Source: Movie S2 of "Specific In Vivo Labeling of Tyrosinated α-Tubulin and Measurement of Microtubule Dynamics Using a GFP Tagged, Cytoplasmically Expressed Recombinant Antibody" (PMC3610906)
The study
The authors express a GFP-tagged recombinant antibody fragment (scFv) against tubulin, called 2G4-GFP, inside living mammalian cells and test how it behaves as a microtubule label.

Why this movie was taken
It is one of the fluorescence recovery after photobleaching (FRAP) experiments used to examine how 2G4-GFP is exchanged in the cell. A living LLCPK cell (pig kidney epithelial line), transfected with 2G4-GFP, is filmed at 37°C on a laser scanning confocal microscope (63x objective, optical section about 1.1 µm). There is one panel, in greyscale: brightness reports 2G4-GFP, both bound and free, not tubulin directly. The red box marks the rectangle bleached with the full-power 488 nm laser; the caption gives the bleach at 3.2 s. Images before that are pre-bleach. The printed clock is in seconds and runs from 0.0 to 28.4 s over 20 frames, so about 1.5 s per frame on average. Scale bar 2 µm.

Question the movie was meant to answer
After the bleach, how does 2G4-GFP fluorescence inside and around the box change over time, if at all, and how fast?

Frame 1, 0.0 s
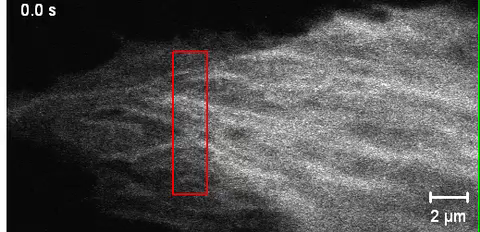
This LLCPK cell is at steady state before the bleach, with 2G4-GFP divided between microtubules and a diffuse pool. Microtubules are polymers of αβ-tubulin dimers that serve as tracks and give the cell its polarity. In interphase animal cells their plus ends typically grow and shrink over seconds to minutes, while most of the lattice between the ends stays put. The antibody fragment is not part of the polymer; it binds tubulin, so its signal depends on its own binding and release as well as on the microtubules.

Here wavy fibres, probably single microtubules and small bundles, run lengthwise from the cell body into a tapering extension. They stand only modestly above a strong haze, which suggests much probe is free or bound to unpolymerised tubulin, though out-of-focus microtubules also contribute. The extension is dimmer than the body, probably because it is thinner. Small dark patches are probably organelles that exclude the probe.

The box, just under 2 µm wide, cuts across several fibres and the cytoplasm between them. Bleaching there will destroy GFP fluorescence, ideally leaving the microtubules intact. Any return could then reflect diffusion of free probe, exchange on existing lattice, or microtubule growth or movement, which speed and pattern should help separate.

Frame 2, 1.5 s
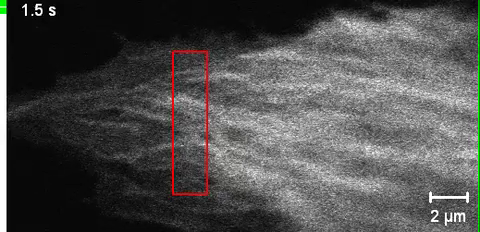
The cell is still at its pre-bleach steady state. The fibres crossing the box and those deeper in the cell body keep the same paths and spacing, and the haze between them is about as strong as before. Small differences in how crisp or bright a fibre looks are no larger than the scan noise, so I would not read them as probe binding or microtubule growth.

An unchanging picture does not mean nothing is moving: 2G4-GFP could be binding and releasing constantly, but balanced exchange is invisible until one population is marked by bleaching. In other mammalian cells plus ends grow at roughly 0.1 to 0.3 µm/s, only a few tenths of a micrometre per frame, which would be hard to see here. With the array holding its layout over this interval, a recovery across the whole box within a frame or two would be hard to blame on microtubule sliding or regrowth.

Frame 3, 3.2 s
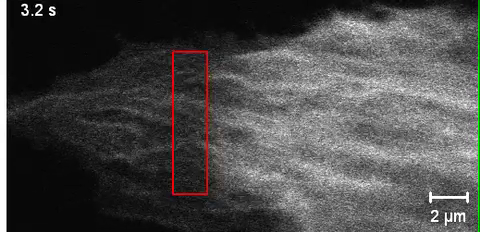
The bleach has destroyed about half of the 2G4-GFP fluorescence in the box, and the loss already grades outward on both sides. Fluorescence in the box falls to roughly 47% of its earlier level. One micrometre beyond the edges about 70% remains, and three micrometres beyond about 90%, with little difference between the extension and the cell body. The far part of the extension has not yet dimmed.

A halo this wide suggests that mobile probe moved during the bleach: bleached molecules diffused out, and fluorescent ones wandered in and were bleached. Stray bleaching light would also spread evenly. In the same study's tau-GFP film, however, the loss around a box of similar width falls off more steeply, which favours probe movement as part of the cause.

Fibres beside the box keep their paths but dim about as much as the haze between them, which hints that bound probe exchanges quickly. Faint fibres also persist inside the box, so the microtubules were probably not cut; their signal could be incomplete bleaching or early rebinding.

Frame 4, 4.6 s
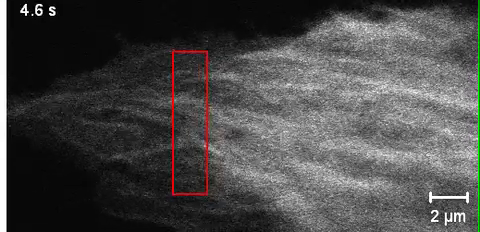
Fluorescent 2G4-GFP is already re-entering the bleached region, while bleached probe spreads outward. Within 1.4 s the box rises from about 47% to 65% of its pre-bleach level, by similar proportions in its upper, middle and lower parts. The steep drop at its borders softens. Meanwhile the extension 2 to 4 µm from the box centre dims further, to roughly 75 to 83%, although the bleaching is over. That continuing loss points to bleached and fluorescent probe trading places by diffusion.

Fibres now run more clearly through the box, lining up with those on either side, and they recover about as fast as the gaps between them. Plus ends of this cell line typically grow at 0.14 to 0.19 µm/s (PMC5962052), less than 0.3 µm in this time, too little to rebuild fibres across a box nearly 2 µm wide, and the array has not visibly slid. The likelier explanation is that bleached probe leaves the existing lattice and unbleached probe takes its place within about a scan, so that arrival by diffusion may set the pace. Some overlapping haze counts as fibre signal, so the binding rate cannot be read off directly.

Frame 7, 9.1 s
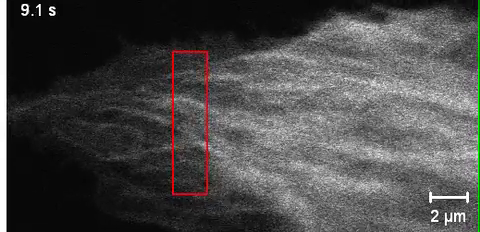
Recovery slows but is far from over: 2G4-GFP in the box climbs from about 65% to 79% of its pre-bleach level in these 4.5 s. Fibres and the gaps between them gain almost together, fibres slightly ahead, as expected if incoming probe shares itself quickly between cytoplasm and lattice. The arching fibre in the upper middle of the box becomes a clearer, continuous line on the same path, within about 0.1 µm. That favours fresh probe binding to standing lattice over sliding, though this interval is long enough for some plus-end growth to contribute.

Bleached probe is meanwhile spreading along the extension. Close to the box the cytoplasm has begun to refill, but 4 to 5 µm from the box centre it falls to a low of about 80% near 7.6 s, and the part beyond is still dimming. The adjacent cell body also dips to about 90%. The extension thus receives the bleached probe as a delayed, flattened wave. The lower part of the box, dim before the bleach, recovers in the same proportion as the rest.

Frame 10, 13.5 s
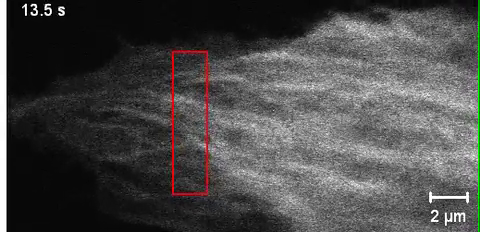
Recovery of 2G4-GFP in the box slows sharply, rising only from about 79% to 82% of its pre-bleach level over these 4.4 s. The arching fibre and its neighbours still cross the bleached stretch on almost the same paths, so the standing microtubules keep their label while the array stays put. The fast phase is therefore mostly over within about 7 s of the bleach.

The extension is evening out in sequence. Within 3 µm of the box centre it gains several per cent, while about 7 µm out it passes its low of roughly 85% at 10.6 to 12.1 s. That order fits bleached probe mixing outward and fluorescent probe following from the cell body. The extension's dimness next to the body is mostly its original, thinner state, not lost label.

An inner curved fibre in the extension stands out less from the haze than before the bleach, while the fibre above it does not. Slight focus change, movement out of the optical section or shortening could each do this.

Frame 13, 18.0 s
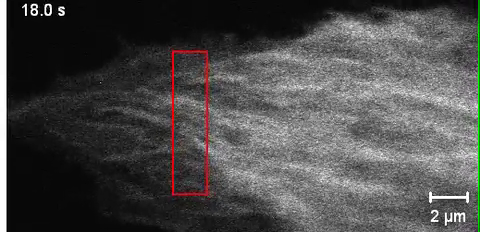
The probe is in a slow late phase: over these 4.5 s 2G4-GFP in the box gains about 2%, close to scan-to-scan flicker. The fibres crossing the box keep nearly the same paths, so recovered label is being held on a standing array. Binding and release probably continue there, but once bleached and fluorescent probe have mixed locally, exchange no longer changes the brightness.

The extension is slowly refilling. Fluorescence 3 to 5 µm from the box centre rises from just over 80% to about 85% of its pre-bleach level, more than the roughly 1% gain of the far cell body, which probably reflects focus or laser drift. Fluorescent probe from the body is still replacing bleached probe there, with haze and fibres gaining together, so nothing here requires a long-lived bound fraction.

The upper curved fibre tipward of the box is back at its pre-bleach brightness, ahead of its surroundings, whereas the inner one stays faint. Such opposite changes suggest small shifts of individual microtubules through the optical section more than probe supply.

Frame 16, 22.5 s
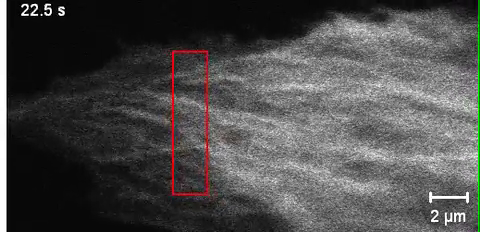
2G4-GFP keeps edging upward: the box goes from about 85% to 88% of its pre-bleach level, and the extension 4 to 7 µm from the box centre from about 85% to 90%. Box and extension are now nearly equal in proportion to their starting levels. The lower part of the box recovers like the rest and is dim only because it was dim before. The arching fibre keeps its path through the box, so the recovered probe still sits on a standing array with no sign of sliding.

The pace is informative. EGFP alone diffuses at roughly 25 to 38 µm²/s in the cytoplasm of other cell lines (PMC5500520), enough to cross 7 µm in about a second. Here the low point needed about 8 s to appear that far along the extension, and refilling is still under way 19 s after the bleach. Repeated brief binding to microtubules, and perhaps to free tubulin, probably slows the probe about tenfold; the fusion's larger size explains only a little.

Just tipward of the box, the arching fibre's continuation stands out better than before the bleach. Focus change, bundling or growth of another microtubule could do this.

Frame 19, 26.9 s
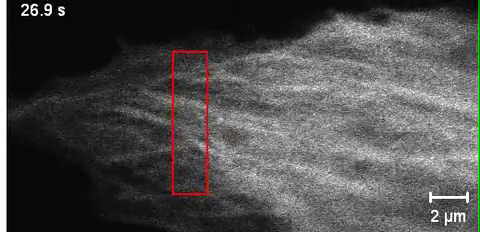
2G4-GFP in the box is now level within scan noise, at about 88% of its pre-bleach signal, while the extension still gains slightly. Fluorescence 3 to 4 µm from the box centre reaches about 92%, and the dip in the nearby cell body has shrunk to 5 to 8%. Nearly 24 s after the bleach, the fibres crossing the box keep their label and nearly the same paths. One fibre at the box's body-side edge looks crisper at 26.9 s, but this is within the usual flicker and does not show new binding or growth.

The box no longer stands out as a dark rectangle: its brightness grades from the dim extension to the brighter body, and fibres cross its borders without an obvious step. Bleached and fluorescent probe have therefore probably mixed locally, by diffusion and by exchange on standing microtubules. The remaining body-to-tip difference is almost all original and probably reflects the extension's thinness. The small shortfall left in the box and both its flanks is what a partly bleached shared pool would leave, so any slowly exchanging fraction must be small.

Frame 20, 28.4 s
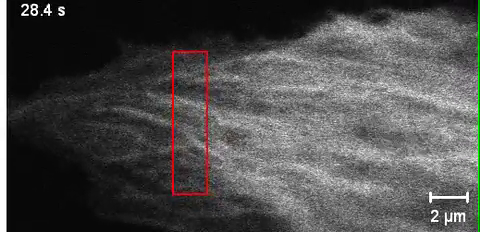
The movie ends with 2G4-GFP nearly evened out, 25 s after the bleach. The last 1.5 s bring no change beyond scan flicker: the box is at about 90% of its pre-bleach signal and the middle of the extension at about 92%. The fibres crossing the box keep their label and paths.

Taken together, the box regained half of its eventual recovery in about 2 s and three quarters by 9.1 s, with a slow gain afterward. The extension dimmed a few seconds late and then refilled. A single mobile pool spreading at an effective 2 to 4 µm²/s reproduces most of this. Fibres and gaps recovered almost in step on microtubules that stayed in place, which favours binding and release faster than, or comparable to, the scan interval, with diffusion setting much of the pace. Plus-end growth would be too slow for the early phase, though over 25 s it could contribute to late changes in single fibres. The movie does not give a binding rate by itself, and the near match between box and flanks leaves little room for an immobile fraction.

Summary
2G4-GFP, an antibody fragment that binds tubulin, is divided in this LLCPK cell between microtubules and a diffuse pool, so its recovery reports probe movement and exchange as well as the polymer. Before the bleach (0.0 to 1.5 s), wavy fibres, probably single microtubules and small bundles, ran from the cell body into a thin, already dim extension. At 3.2 s the box fell to about 47% of its fluorescence, with a graded loss several micrometres to both sides. By 4.6 s it was back to about 65%, by 9.1 s to 79%, by 13.5 s to 82%, and it crept to about 90% at 28.4 s. The extension dimmed as bleached probe spread into it, reaching its low of about 80 to 85% between roughly 7 and 12 s at increasing distance, and then refilled to about 92% through its middle. Fibres and gaps recovered almost together on nearly unchanged paths, so fresh probe probably diffused in and exchanged rapidly on standing lattice.

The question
Fluorescence in the box falls at 3.2 s and regains half of its eventual recovery in about 2 s; about 80% of the lost signal returns by 28.4 s. Around the box, nearby flanks dim at once and refill, while more distant extension and body dim later and then partly refill. The movie answers the question well for timing and pattern. Percentages are approximate because they come from a compressed film, sampling every 1.5 s may miss the fastest phase, and 2 to 3% of the late gain is shared by the far cell body. The second 2G4-GFP film also recovers quickly, within its 5 s sampling, whereas tau-GFP in the third takes about 5 s to half and reaches only about two thirds of its starting level in 30 s. Fibres returning in place favour rapid binding and release over microtubule regrowth, but a binding rate cannot be separated from diffusion here.

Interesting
1. Bleached probe moves down the extension as a delayed wave. An effective diffusion of 2 to 4 µm²/s fits, about a tenth of that of EGFP alone in other cells (25 to 38 µm²/s, PMC5500520). Brief, repeated binding to microtubules or free tubulin would explain the slowing. Confidence is moderate. Repeating the bleach with free GFP, with a non-binding scFv-GFP of equal size, and after microtubule depolymerisation would test this.

2. Fibres and the haze between them recover, and beside the box lose signal, almost in step. Bound probe probably exchanges within about a scan, so diffusion limits the return. Confidence is moderate, since out-of-focus light mixes the two. If so, half-time should rise with box size; bleaching boxes of several widths with faster scanning would test this.

3. The array holds its paths to about 0.1 µm for most fibres, yet one fibre and the arching fibre's continuation tipward of the box end clearer than before the bleach, while an inner curved fibre fades. Small shifts through the optical section, bundling or microtubule growth and shortening are possible; 2G4-GFP itself might also stabilise the array. Confidence in the cause is low. A second tubulin label in a z-stack, and EB1 tracking at low and high 2G4-GFP, would help.

